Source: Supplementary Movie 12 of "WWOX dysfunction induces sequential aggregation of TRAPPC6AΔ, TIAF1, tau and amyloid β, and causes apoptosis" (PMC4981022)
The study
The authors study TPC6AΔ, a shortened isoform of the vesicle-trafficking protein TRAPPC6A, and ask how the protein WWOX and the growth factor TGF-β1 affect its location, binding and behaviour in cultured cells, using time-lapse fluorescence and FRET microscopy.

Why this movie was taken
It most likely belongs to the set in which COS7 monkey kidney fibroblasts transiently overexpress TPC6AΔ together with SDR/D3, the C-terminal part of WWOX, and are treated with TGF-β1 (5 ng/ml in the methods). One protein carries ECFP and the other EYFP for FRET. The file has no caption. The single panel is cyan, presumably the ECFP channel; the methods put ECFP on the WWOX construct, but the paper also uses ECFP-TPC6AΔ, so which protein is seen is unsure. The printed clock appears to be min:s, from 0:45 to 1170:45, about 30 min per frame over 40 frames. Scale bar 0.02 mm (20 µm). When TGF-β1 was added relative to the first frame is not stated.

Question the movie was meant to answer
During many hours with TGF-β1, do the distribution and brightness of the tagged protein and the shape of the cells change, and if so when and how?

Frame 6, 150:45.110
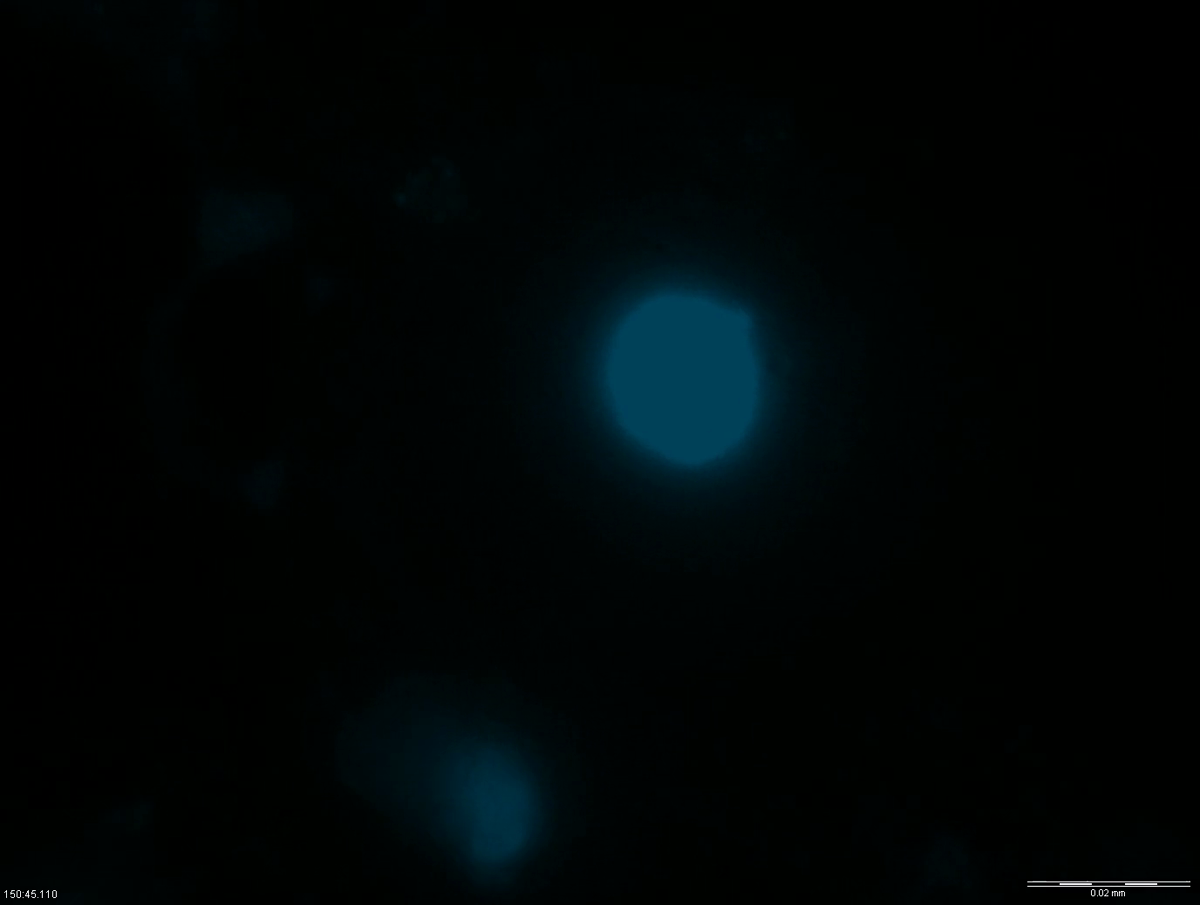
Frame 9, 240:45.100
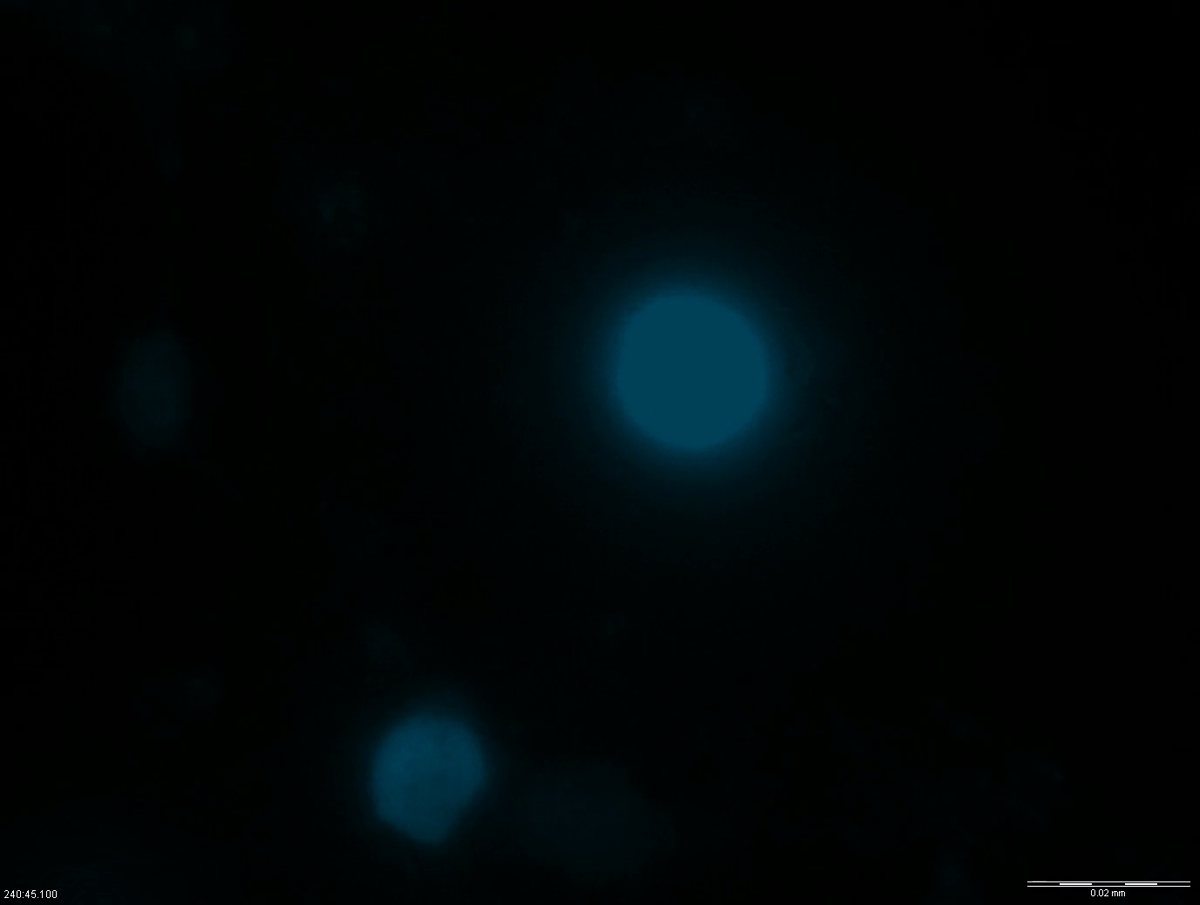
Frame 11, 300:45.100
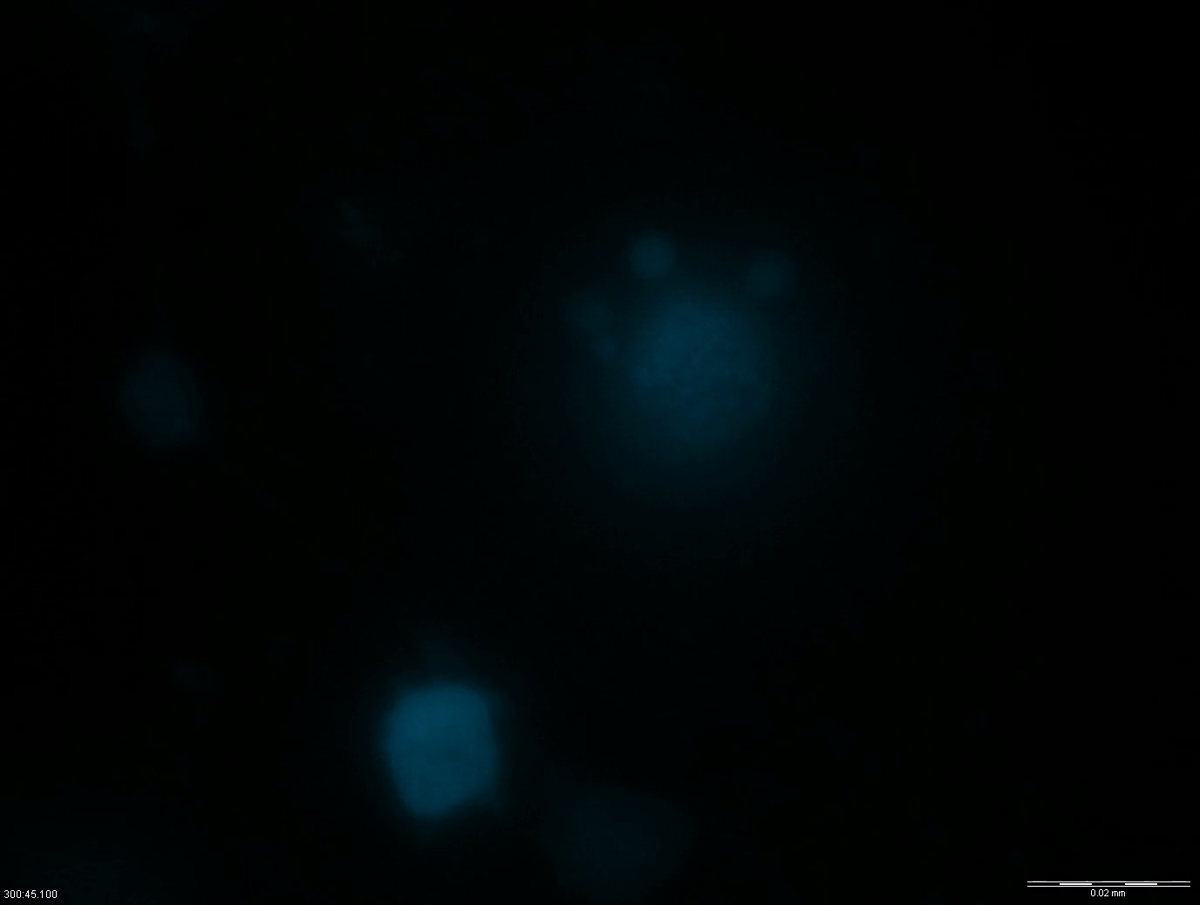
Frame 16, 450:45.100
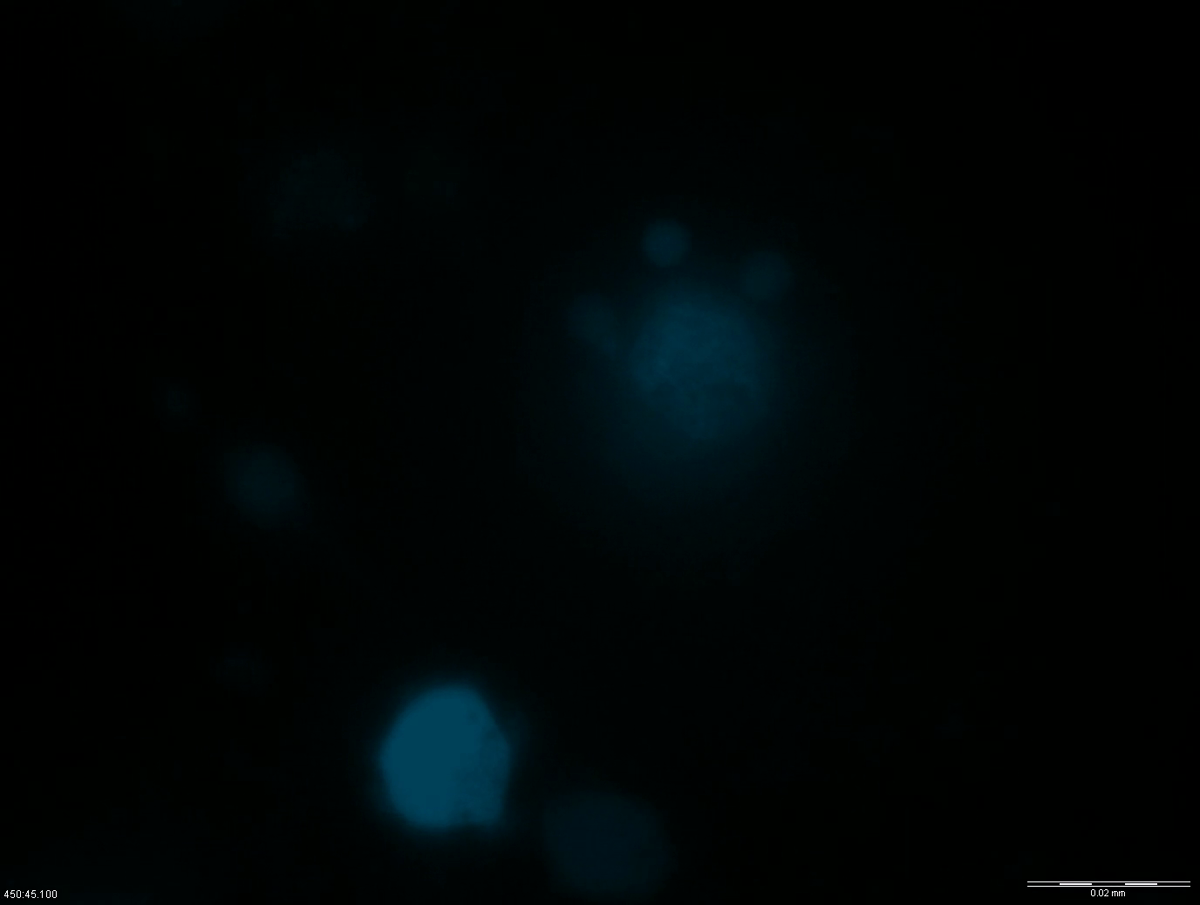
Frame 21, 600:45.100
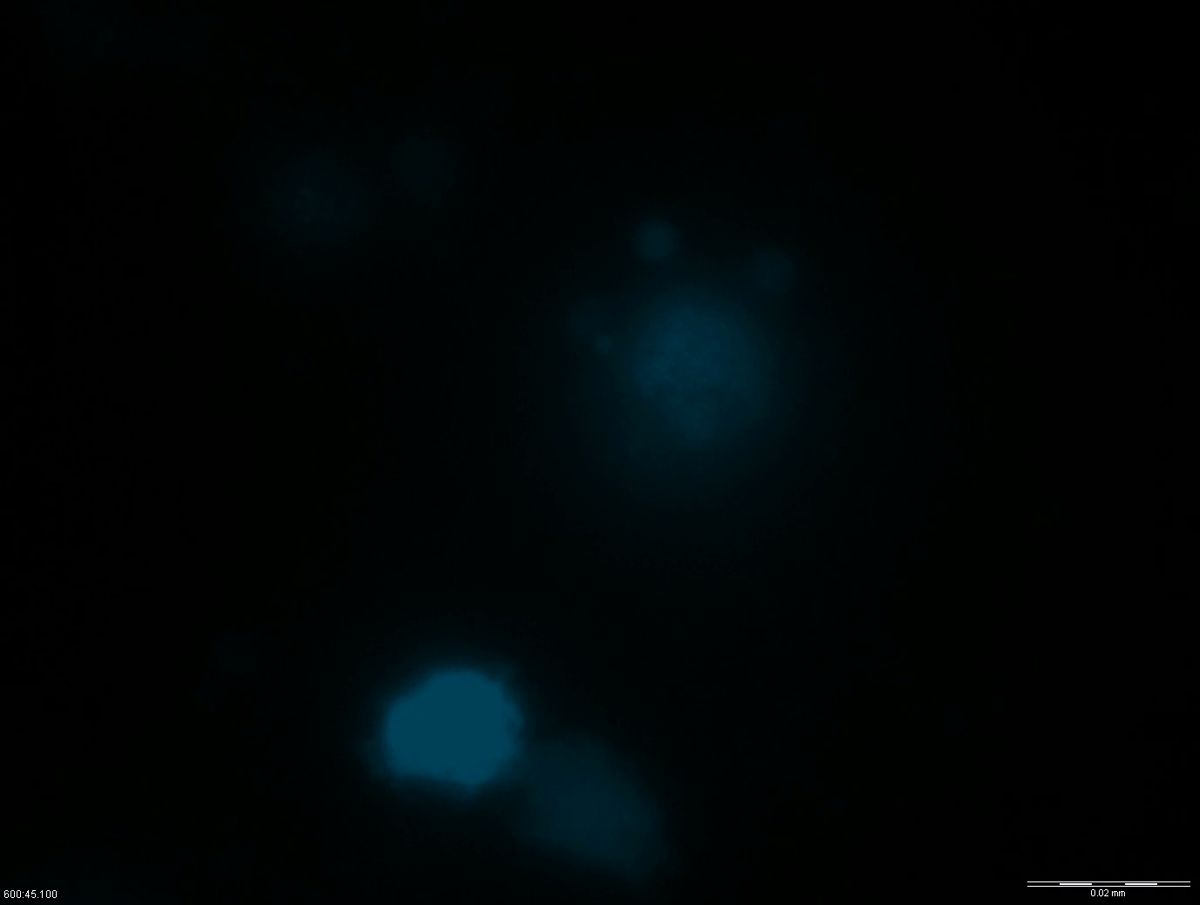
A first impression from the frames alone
A parked dim cell body speeds up step by step toward the bright cell. The frames show this body moving away for about 90 min, then sitting almost still from frame 9 to about frame 14. It then moves in growing steps of roughly 4, 12 and 43 µm per 30 min toward the bright neighbour, leaving a faint spot behind. The notes report a thin process joining the two in transmitted light, gone on arrival. The last step is faster than typical fibroblast crawling. A simple elastic recoil should be fastest at release and then slow, so growing steps suggest adhesions failing one after another under sustained pull, or active reeling by the neighbour (inference). At 30 min sampling a single late snap cannot be excluded.

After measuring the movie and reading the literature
Stretched cell body snaps along its tether
In one event, a small cell body held between two thin strands hardly moved for about two and a half hours, then, as the strand behind it broke up, travelled along the front strand in steps of 4, 12 and 43 µm per half hour to a pair of neighbouring cells, where it disappeared and may have merged with the dimmer one.

What could not be tested comes first. Nothing was cut, no force was measured, frames are 30 min apart and there is no membrane marker. Tension, its cause and any merger are therefore inferred, from one event.

The first reader's kinematics hold. The dim body moves 0.8-2.0 µm per half hour in frames 9-14, then 4.2, 12.0 and 43.1 µm. The field does not drift, and the body keeps its size and brightness until frame 16.

Movie 14, transmitted light of the same field, explains much of it. While parked, the body hangs between a strand to a cell at the top edge and a strand running diagonally down. The rear strand is continuous through frame 14, a bead and thread in frames 15-16, and gone by 17; the bead is the 'faint spot'. Headings of 47°, 44° and 41° follow the front strand at about 45°, which shortens from 52 to 35 µm before the last jump. A body released when its rear hold failed is the simplest account. Gradual failure and a late single snap cannot be separated, and active reeling is not excluded.

The destination is less certain than stated. In frames 12-13 the strand passes the bright cell's flank and reaches the dim cell, but in frame 16 it is visible only to the bright cell's top. The body appears between the two at frame 17 and is missing at 18, when the dim cell is longer, more granular and brighter. Its cyan area rises from 157 to 250 µm², against 97 µm² for the body. Against merger: signal rises more than the body can supply (138 to 280, against 223), brightening began earlier and continued, and transmitted-light outlines grow only from 169 to about 192-205 µm². Merger is slightly more likely than not.

Two neighbours also retract along strands, with hand-read steps that grow before contact. So 3 of 3 noticed bodies retract; 2 of 3 are then no longer separate, and 1 of 3 stays separate. This was no census, and the movies showing it are one field. With no comparable control field, no link to TGF-β1, TPC6AΔ or SDR/D3 can be claimed.

Figure 6b-c uses only the central cell, and the text read does not mention the event. Slingshot migration is the nearest known behaviour, with matrix recoil instead of a cell strand. I rate this a real, mostly ordinary mechanical event; only the possible re-absorption merits a faster movie with a membrane marker.

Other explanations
1. Active reeling by a neighbour or by strand contractility as main driver (25%): for, the strand looks thicker in frames 13-14 and ends on the bright cell's top in frame 16; against, motion starts as the rear strand breaks, and centroids of bright and dim cell move only about 2.5 µm or less per frame in 14-16. Not excluded.
2. Slow yielding then one late passive snap between frames 16 and 17 (45%; compatible with the best explanation): sampling cannot separate it from stepwise failure.
3. Free floating or flow (7%): against, heading follows the strand, which is still attached in frame 16; the flow control failed, so this is not formally excluded, and the last 43 µm step was unobserved.
4. Different cells in frames 16 and 17 (4%): against, one like object lost and one gained, similar granules; for, the area difference (97 against 59-67 µm²).
5. Ordinary crawling (3%): the body is round with no leading edge.
6. No merger: the body floated off, or lies over or under the dim cell (about 40-45% of the end point).
7. Drift, splice or display artefact (1%): checks.

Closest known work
Nearest opened: PMC6414652 (passages read), slingshot migration. Same: stagnant phase, rear adhesion failure, sudden translation. Differs: there the energy is in stretched matrix fibres; here a round body runs along a cell strand in a dish with dying cells. Left as new: only the possible re-absorption of a distant body by its partner, 1 event, unproven.
PMC3741384 (opened; searched for fuse, regress, coalesc, no match): multilobular cells after blocked cytokinesis; no rejoining passage found.
Abstract openings only: PMC3523968, model of tail detachment under stress; PMC13578904, actin contraction in membrane nanotubes, relevant to reeling; PMC4490561, beads-on-a-string apoptotic protrusions, resembling the beaded rear strand, but there beads shear off.
I found no paper on a tethered body drawn back and absorbed in cultured fibroblasts, but the search was 7 queries over titles and abstracts.

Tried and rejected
Rejected by test: drift, repeated frames, fading. Made unlikely: swapped cells.
Failed: debris template tracking as a flow control, not used. Halo-corrected segmentation at frame 17 joined body and dim cell, so frames 16 and 18 are compared. Movie 13 and 15 areas depend strongly on threshold.
Narrowed on rechecking: I no longer reject the bright cell as the puller. The strand is seen to reach the dim cell only in frames 12-13; by frame 16 its visible end is on the bright cell's top.
Not run: full reading of the source paper, systematic count of all tethered cells, rear strand check in the two neighbours.

